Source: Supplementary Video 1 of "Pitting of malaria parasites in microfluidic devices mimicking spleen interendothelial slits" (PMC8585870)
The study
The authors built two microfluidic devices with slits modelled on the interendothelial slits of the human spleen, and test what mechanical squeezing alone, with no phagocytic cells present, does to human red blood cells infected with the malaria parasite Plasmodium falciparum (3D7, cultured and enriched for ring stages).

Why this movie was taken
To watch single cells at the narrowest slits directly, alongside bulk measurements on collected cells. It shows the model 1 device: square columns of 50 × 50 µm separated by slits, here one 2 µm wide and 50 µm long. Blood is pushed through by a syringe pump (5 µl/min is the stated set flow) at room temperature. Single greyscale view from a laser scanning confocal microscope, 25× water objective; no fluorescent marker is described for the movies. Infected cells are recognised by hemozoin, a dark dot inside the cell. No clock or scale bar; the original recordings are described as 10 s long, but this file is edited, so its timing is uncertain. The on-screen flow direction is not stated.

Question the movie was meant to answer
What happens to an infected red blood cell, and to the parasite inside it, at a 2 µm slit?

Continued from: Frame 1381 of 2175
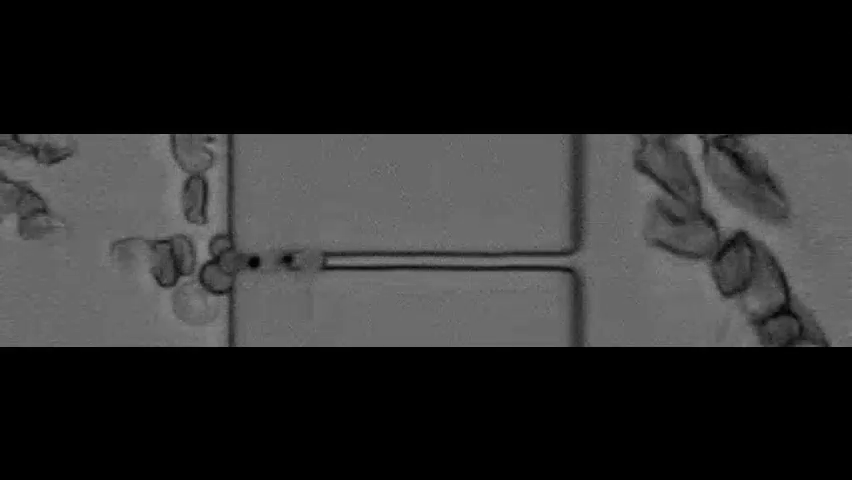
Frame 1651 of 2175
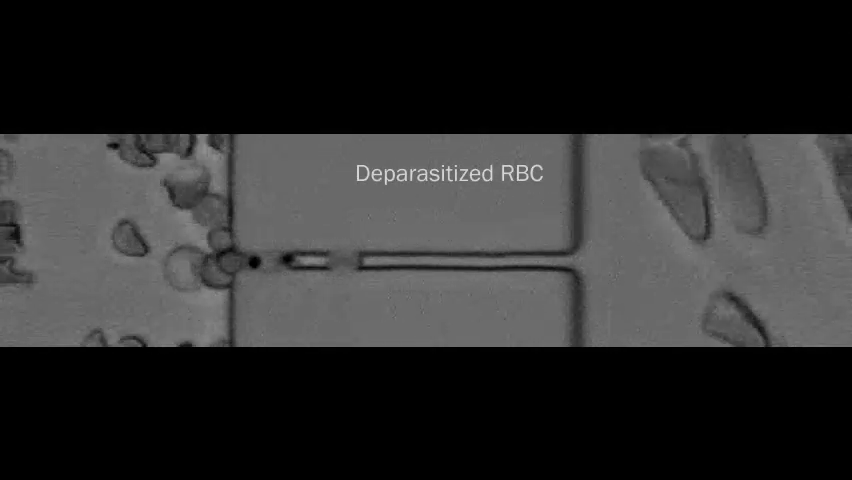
The stall has broken: the host's leading portion has come away from the front hemozoin dot and advanced about 5 µm, while both dots stay at their old positions. A slow approach preceded the break. The tip began to gain ground again, about 0.6 µm, and the notch ahead of the front parasite deepened as the filled front pulled away. Then, within a single view, the portion jumps nearly 2 µm and a clear gap opens behind it; the next steps shrink quickly, to about 1 µm and then 0.4 µm. A jump that decays fits a thinned neck giving way and releasing stored tension and pressure, though the breaking of membrane itself is too fast and fine to resolve.

This is the first visible separation consistent with pitting, in which host membrane and haemoglobin flow on, a neck pinches and reseals, and the parasites are left behind. The released piece carries no visible dot, and it keeps its length of just under 5 µm and its haemoglobin contrast, so it probably resealed without lysing. The slit walls reappear in the gap, showing fluid there and no resolved tether. That fluid probably leaked past the parasites, so my inference of a tight seal was too strong. Pale material persists between the dots, so some host may remain with them.

The authors call the piece a "Deparasitized RBC". The preceding stretch, filling and waist argue against a separate cell that had merely abutted the front parasite, but a host fragment is not excluded.

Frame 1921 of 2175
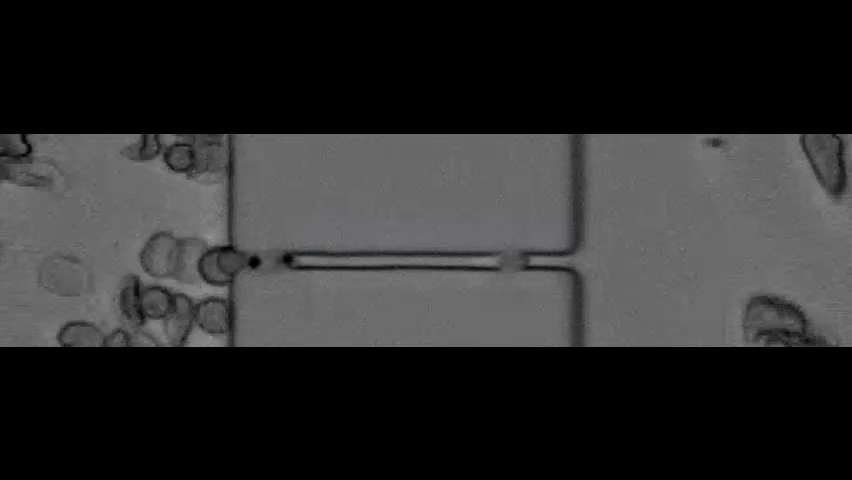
The released host portion is now travelling toward the slit exit while both parasites stay trapped near the entrance, so the separation lasts. It has moved about 24 µm in fairly even steps, slightly larger at first, and keeps a length of 4 to 5 µm, its dot-free appearance and its haemoglobin contrast. That supports a closed membrane, with no sign of lysis. No tether trails it, and nothing recoils.

The even pace suggests that fluid leaking past the parasites carries it, with the jam and wall friction limiting its speed; cells in the open channels are replaced much faster. It still may be a host fragment rather than a whole red cell, because slit depth is unseen and its volume unknown.

The mouth changes too. The smaller flank cell of the trio leaves soon after the release, so that holding was reversible. The larger one stays and shifts until it sits squarely behind the rounded body, overlapping it across the mouth, as expected if more fluid is now drawn into the slit. The parasites do not respond. The authors point to the front dot as a "captured Malaria parasite", but pale material still joins it to the rear dot, so the parasites may remain wrapped in host membrane.

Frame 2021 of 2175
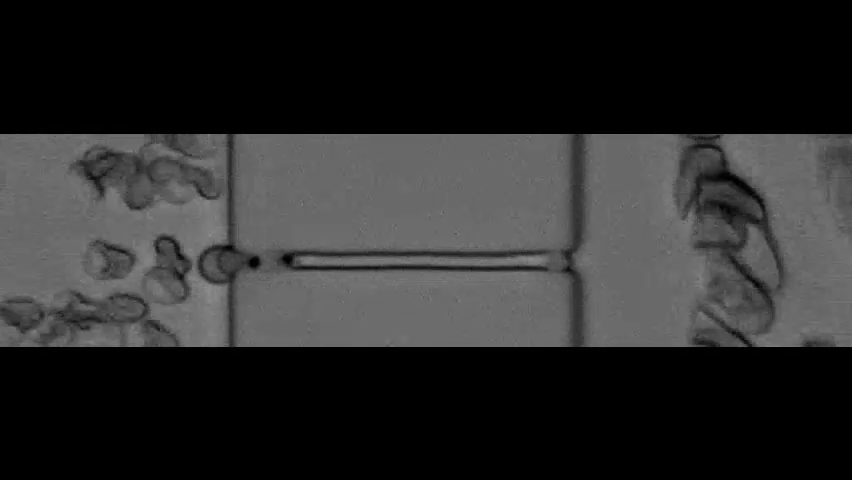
The released host portion has reached the slit exit, while both parasites stay jammed near the entrance, so squeezing has kept them apart across nearly the whole slit. It covers the last 6 to 7 µm smoothly but slows by about a third, with no jump and no loss of contrast and still without a dot. Its contact with the walls shortens only as its front enters the rounded, widening exit. That behaviour fits slow leak flow pushing a closed, intact membrane. It has not yet visibly widened outside; re-expansion there would test whether it is a whole red cell or a small fragment.

Behind the parasites, visitors touch and leave, but two held members remain: the rounded body in the mouth, tapering into the slit toward the rear dot, and the larger flank cell, which now caps it from behind as a rounder, overlapping outline. The body is therefore truly lodged. If it is the host's own rear, the travelling piece is only a fragment; it could equally be a second cell drawn partway in.

Upstream, thin strands briefly bridge slower red cells, which strengthens the case for membrane tethers at adhesion points over scan distortion alone.

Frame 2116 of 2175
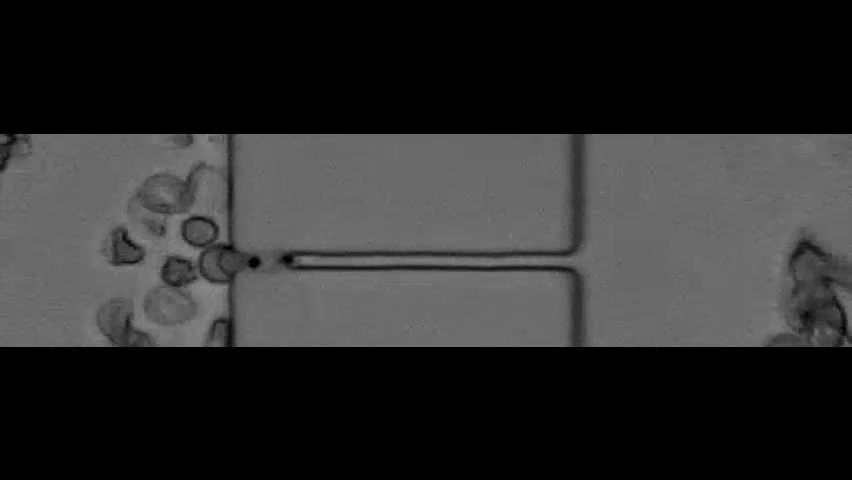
The released host portion has left the slit and been swept away, while both parasites stay jammed near the entrance. This completes what looks like mechanical pitting, with no phagocyte needed. Its front bulges out first, still advancing slowly; then it bends along the column face, slides out as a smooth club with a narrower tail at the exit corner, and is gone. The speed-up fits slow leak flow and wall friction governing it inside the slit, then open-channel shear dragging it away.

Its closed outline and retained contrast argue against lysis. Outside it lengthens under shear from roughly 7 to nearly 9 µm, at about 2.5 to 3 µm wide, close to neighbouring red cells seen edge-on, so a largely whole cell is now more plausible than my fragment emphasis suggested. Scanning may exaggerate the length, and it leaves before its face or resting shape can be seen, so its volume and recovery remain unknown.

The rounded body still plugs the mouth behind the parasites, and whether it belongs to the original host is unresolved.

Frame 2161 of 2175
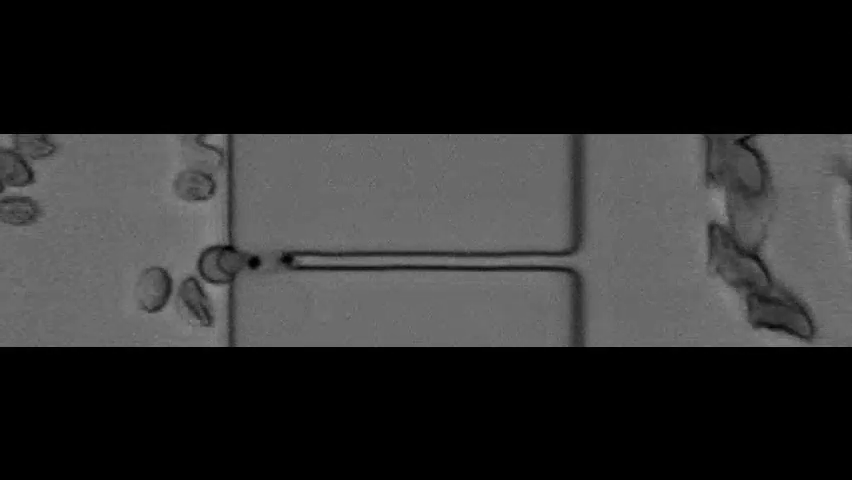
The parasites stay captured after the released host portion has gone. Both hemozoin dots keep their positions and spacing, and the slit ahead is empty to its exit. With nothing left to resist flow farther along, the pressure drop probably now falls almost wholly across the jam, yet neither parasite creeps forward. Stiff parasite material, wall friction or the rear anchor must therefore hold them, not an obstruction ahead.

Red cells pile onto the mouth and leave its two held members in place. When exposed, they are a darker body tapering into the slit toward the rear dot and, overlapping it from behind, the rounder flank cell that has been at the mouth since the start. The flank cell is thus a second cell; the tapering body could still be the host's own rear. Its size and contrast have hardly changed throughout, which gives no sign that it was drained to make the released piece, although its depth is unseen.

For this cell, a 2 µm slit and flow alone separated a dot-free red cell portion from its hemozoin, without phagocytes. The movie does not show whether the parasites are free of host membrane or alive, or whether the released cell recovers.

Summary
A red cell can fold through a 2 µm slit because its membrane area exceeds what its volume needs, but stiff parasite material resists. From frame 1, two hemozoin dots, labelled ring-stage parasites, sat jammed near the upstream mouth while most blood bypassed them.

The dots did not move, but their host did. From about frame 57 its pale tip crept deeper into the slit, gaining about 1.3 µm by frame 591 and 1.9 µm by 1381. Meanwhile the leading portion darkened, probably as haemoglobin passed the front parasite into it, and from about frame 1070 a waist formed just ahead of that parasite. After 1381 the tip sped up again, reaching about 2.6 µm of total advance.

Between frames 1629 and 1633 a dot-free portion, just under 5 µm long, broke away with a jump of nearly 2 µm. It then crossed the slit smoothly, reached the exit by about frame 2021 and was gone by 2097. Both dots and the rounded body in the mouth remained at the end. The file has no clock, but its views advance at a uniform rate, so relative durations can be compared: the visible stall lasted roughly four times as long as the transit.

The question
The movie answers partly. Squeezing by flow, without phagocytes, separated a dot-free, haemoglobin-containing portion from both hemozoin dots, which stayed captured. Frames 1–1629 show the jam, slow protrusion and narrowing; 1633 the separation; 1651–2093 the transit and exit; 2161 the retained dots. The stretching, filling and waist favour one deforming host over a separate cell abutting the front parasite.

The released portion kept its closed outline and contrast, which suggests resealing without lysis. The narrowing was visible, but the final pinch was not resolved. The movie does not show whether a whole cell or a fragment left, whether the dots remain in host membrane, or whether either part is viable. It is one event. The authors' companion movie at a shorter slit ends the same way, with the dark parasite mass left at the entrance.

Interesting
1. Release came as a slow transfer and then a snap. Host material crept and collected ahead of the front parasite, a waist formed, and the front sprang away in steps that quickly shrank. A neck failing under tension would do this. I am confident in the creep and the jump, moderately so in the waist, and less so that darkening means haemoglobin transfer, because thickening in depth would look alike. Fast, unedited imaging with a membrane dye, at several pressures, would test it.

2. The rounded body stayed in the mouth after release, tapering toward the rear dot, with its size and contrast hardly changed. If it is the host's rear, the cell was divided rather than simply cleared of its parasites; if it is a second cell, it may have helped hold them. In the companion movie the rounded upstream lobes disappear as the host leaves, so a lasting rear body is not a general feature. Membrane and parasite-DNA dyes with volume imaging would decide, as would measuring the released cell's area and volume.

3. Two flank cells were held at the mouth throughout the stall. After release one left, and the other shifted nearly 2 µm in all, some of it before the break, to sit behind the plug. Increased leakage drawing it in would explain this, with adhesion an alternative. Passing red cells also stacked and were sometimes linked by thin strands, although scanning distorts fast cells. Tracer beads would test the leak, and washed or uninfected cells the adhesion.

